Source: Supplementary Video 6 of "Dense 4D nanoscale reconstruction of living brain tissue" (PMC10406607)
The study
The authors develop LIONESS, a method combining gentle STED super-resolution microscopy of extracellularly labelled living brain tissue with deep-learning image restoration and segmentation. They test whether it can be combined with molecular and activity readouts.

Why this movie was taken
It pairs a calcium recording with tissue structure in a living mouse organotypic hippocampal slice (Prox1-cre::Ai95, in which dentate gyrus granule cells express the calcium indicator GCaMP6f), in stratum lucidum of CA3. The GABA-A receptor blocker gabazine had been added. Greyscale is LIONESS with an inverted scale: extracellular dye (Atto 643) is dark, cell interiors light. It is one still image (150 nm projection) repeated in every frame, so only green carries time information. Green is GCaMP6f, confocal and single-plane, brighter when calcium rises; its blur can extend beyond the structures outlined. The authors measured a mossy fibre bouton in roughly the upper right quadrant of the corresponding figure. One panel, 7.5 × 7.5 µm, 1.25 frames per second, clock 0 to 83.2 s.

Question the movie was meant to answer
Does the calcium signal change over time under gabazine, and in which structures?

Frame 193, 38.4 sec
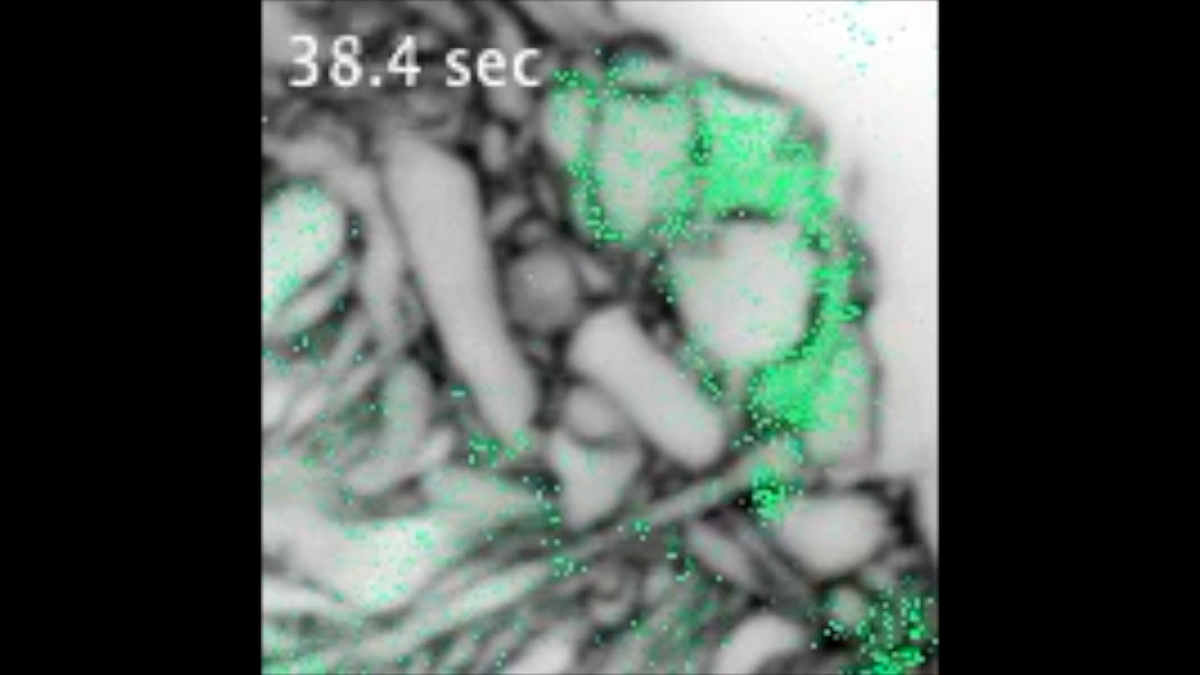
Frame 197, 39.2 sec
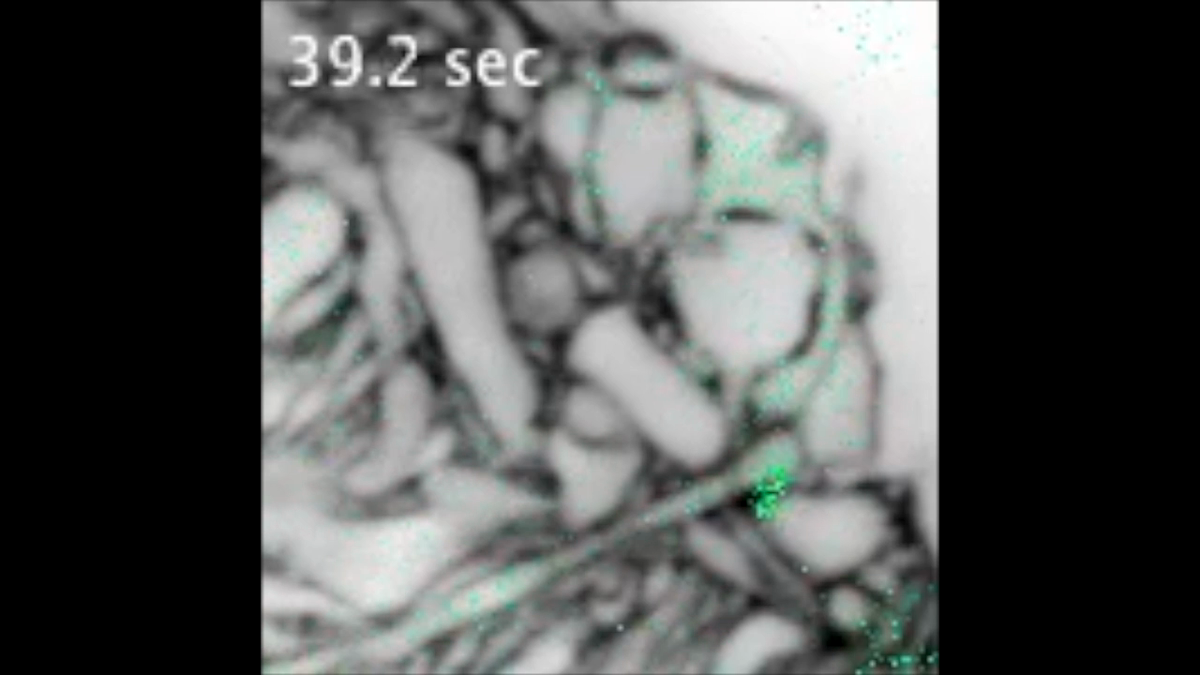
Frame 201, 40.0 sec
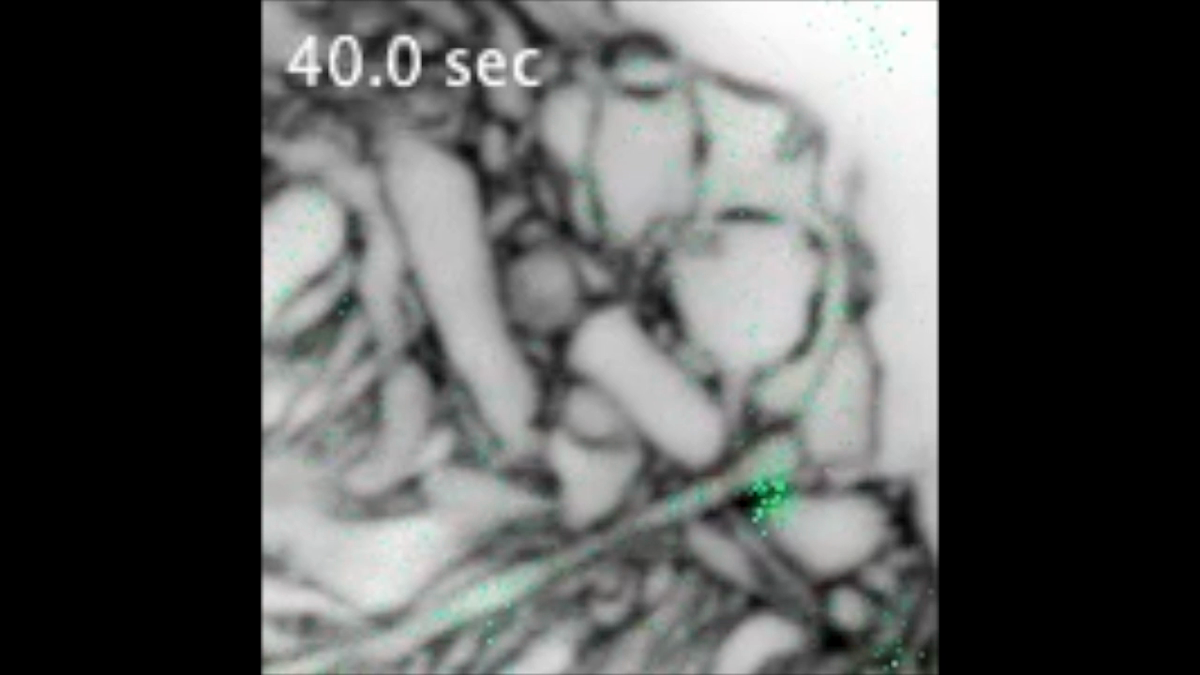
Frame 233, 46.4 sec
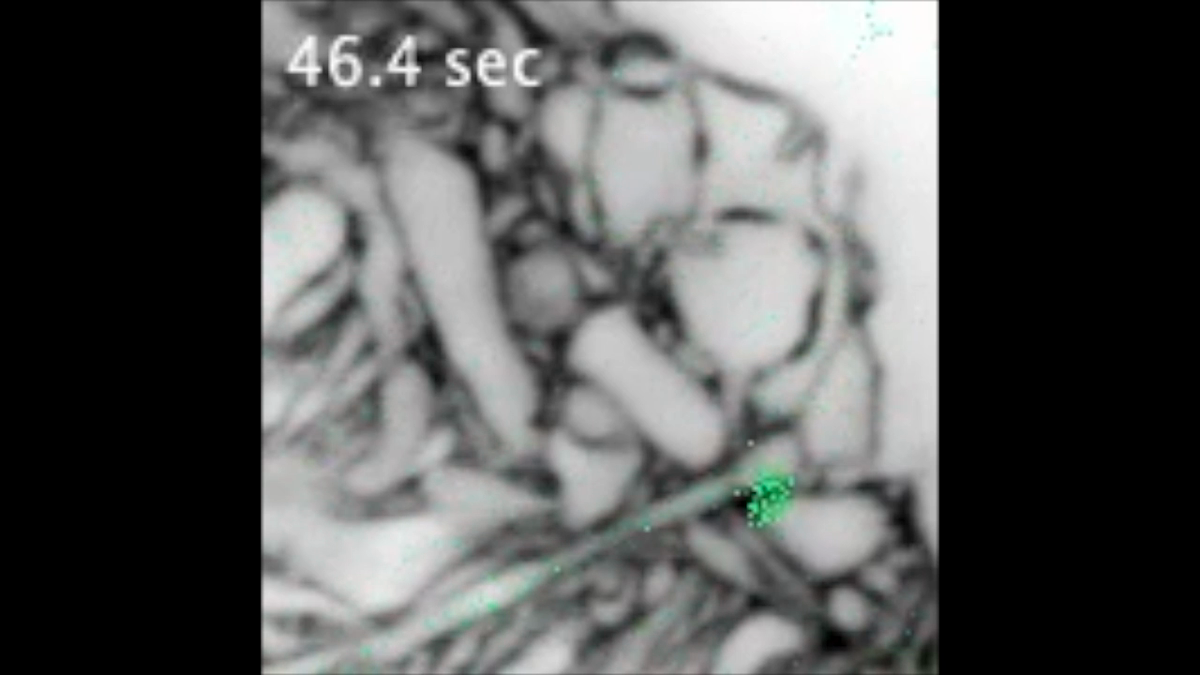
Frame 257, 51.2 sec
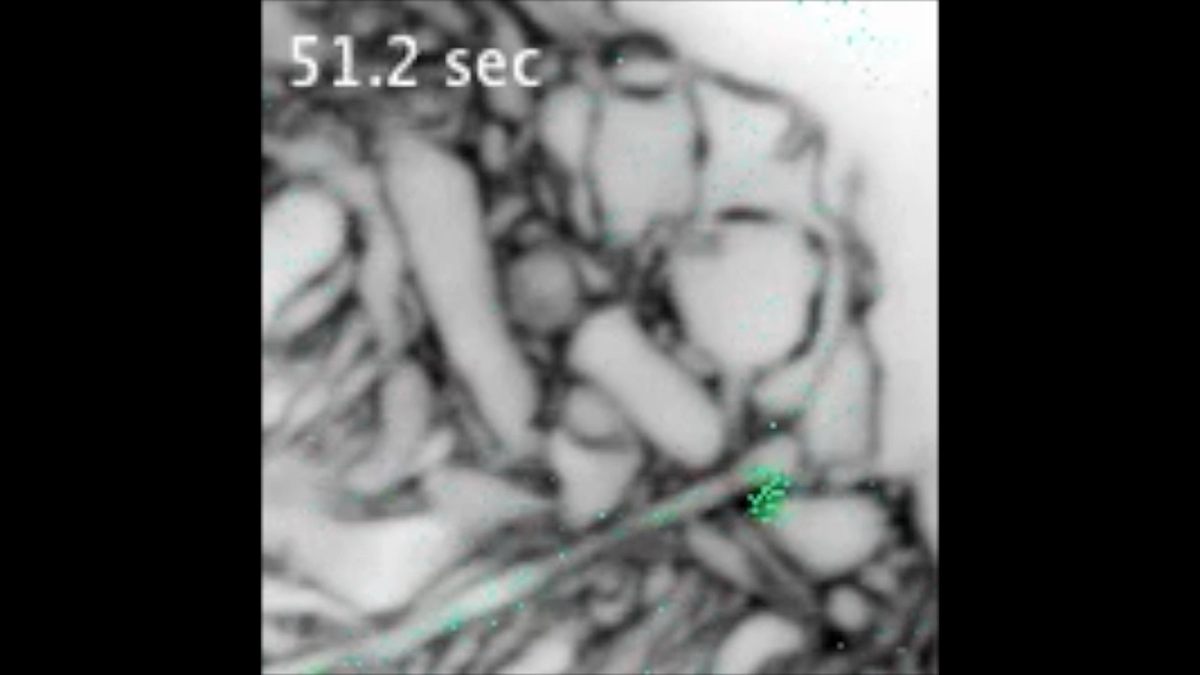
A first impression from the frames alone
Bouton and pale profiles change their relative response between bursts, pointing to more than one independently recruited axon. Seen: in the second burst (38.4 s) the bouton is densely bright while the large pale profile and the profile beyond the long process respond weakly. In the third (72.8 s) the bouton is as bright or slightly less so, yet both pale profiles respond much more strongly. The large pale profile was also strong in the first burst. Inference: one axon with fixed boutons should scale its sites roughly together, so the changing ratio favours at least two granule-cell axons firing different spike numbers, with the two pale profiles perhaps sharing one. Scan timing is the main rival, because the large pale profile is scanned late and decays fast. However, the bouton keeps a larger share of its rise one sample after the second burst than after the third, which would suggest a later onset and so less decay in that scan, the opposite of what is needed. Branch failure or bouton-specific calcium-channel modulation could also change the ratio. The notes left 'several axons or branches of one' open.

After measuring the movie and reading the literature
One pale profile breaks step with its neighbours
In living hippocampal tissue, across two network bursts a large nerve terminal lit up almost equally, while one nearby pale structure lit up 1.7 times more in the later burst; different nerve fibres are the simplest but untested reason.

Gabazine makes granule cells fire together, and this movie catches three such bursts in a small patch of mossy fibre terrain. The claim was that a bouton and two pale profiles change proportions between the second and third bursts, so more than one axon is present. The decisive tests, tracing the profiles in three dimensions and sampling faster, cannot be done with what is published.

What survives is one profile in one pair of bursts. The bouton was almost equally bright both times (ratio 1.04, 1.00-1.10), while the large pale profile at lower left rose 1.69-fold (1.49-1.98). Of nine measured regions it is the only clear outlier, about 4 standard errors from the rest; the other eight fit one common ratio acceptably. Seven of the eight brighter tiles lie at lower left, but one tile beside them fell. The second pale profile is not confirmed: candidates give 1.12 and 1.14, with intervals spanning 1.

The serious rival is the scanner. Each image is drawn row by row and the signal mostly fades within one 0.8 s frame, so the moment of firing decides what is lit, as the overview movie shows. Yet tissue on the same rows as the pale profile did not share its change (0.96 against 1.73), and allowing a row trend left it an outlier. As the first reader argued, the bouton kept more signal after the second burst than the third (0.14 against 0.08), the wrong direction for a late third onset. Against my reading, a shared-burst model fits imperfectly even without the profile (28.3 on 12 degrees of freedom), and an earlier version failed worst at the bouton's tail. Drift is present, but a strong, weak, strong sequence does not suit steady drift.

So the profile and bouton probably do not report one shared signal. Two axons with different spike numbers or timing is the simplest cause (about 60%), but that is inference. Branch failure or local calcium-channel changes remain open, one sample cannot tell a smaller response from one caught early, and the signal spreads over dark neuropil.

The paper plots only the bouton, whose peaks of about 5.9 and 6.0 agree with mine, and draws no biological conclusions. Granule cells are already known to take part differently from one discharge to the next in epileptic mice (PMC7708476). Many axons are expected in stratum lucidum, so this is a small, ordinary example.

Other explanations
1. One axon with branch failure or site-specific calcium-channel modulation: about 18%. For: would give such a ratio change. Against: nothing positive in the movie; PMC5820996 says dense sodium channels secure conduction over multiple boutons. Not excluded.

2. Scan timing with one shared spike train: about 12%. For: timing matters greatly. In E1 only rows beyond about 80-90 of 150 reached full signal, and Video 5 bursts light only rows after onset. Bouton ratio itself falls from 1.07 to 0.89 down the scan. Against: same-row tissue does not share the change; a linear row trend leaves the profile at 4.4 SE; the lower residuals after E3 argue against a later onset in that scan.

3. Focus or sideways drift: about 7%. For: the steady spot moved about 10 video pixels left over the movie, 5 between bursts, and its total fell by about a quarter; a thin out-of-focus source would be sensitive. Against: the profile runs strong, weak, strong, and region shifts keep 1.57-1.82. E1 was sampled at another phase, so this argument is moderate.

4. Display saturation hiding a larger bouton rise in E3: about 3%. Against: the authors' trace shows about 5.9 and 6.0, matching 1.04-1.06 here.

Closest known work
Nearest: PMC7708476 (opened, passages). Same: different epileptiform discharges recruit different granule cells, and a cell's recruitment varies from event to event. Differs: in vivo, chronic epilepsy, somata. Left as new: only a small example seen at presynaptic scale in a gabazine-treated slice, in one profile and one burst pair, with axon identity untested.

PMC5820996 (opened, passages): mossy terminal spikes in trains; bears on branch failure. No paired boutons or network bursts.

PMC9907395 (opened, passages): similar spike-calcium coupling in hilar and CA3 mossy terminals; notes one axon forms differing bouton types. No burst-to-burst ratios.

PMC7685170, PMC6558140 (not opened, abstracts): stimulated mossy terminals, calcium decay and release sites. Eight searches returned no direct match for neighbouring mossy boutons differing between disinhibited bursts.

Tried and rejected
Bouton dimmer overall in E3: rejected (1.04). Both pale profiles rising: not confirmed. Registration error: best bouton shift about 3 video pixels, ratio kept. A general spread of ratios across many sites: rejected, the other 8 regions fit one ratio acceptably (12.7 on 7 df). E1 onset order between left side and bouton: too noisy. Row-wise E2/E3 change inside the pale profile as proof of a late spike: space and time are confounded. Video 5 as a repeat: not accepted because of clipping and compression.

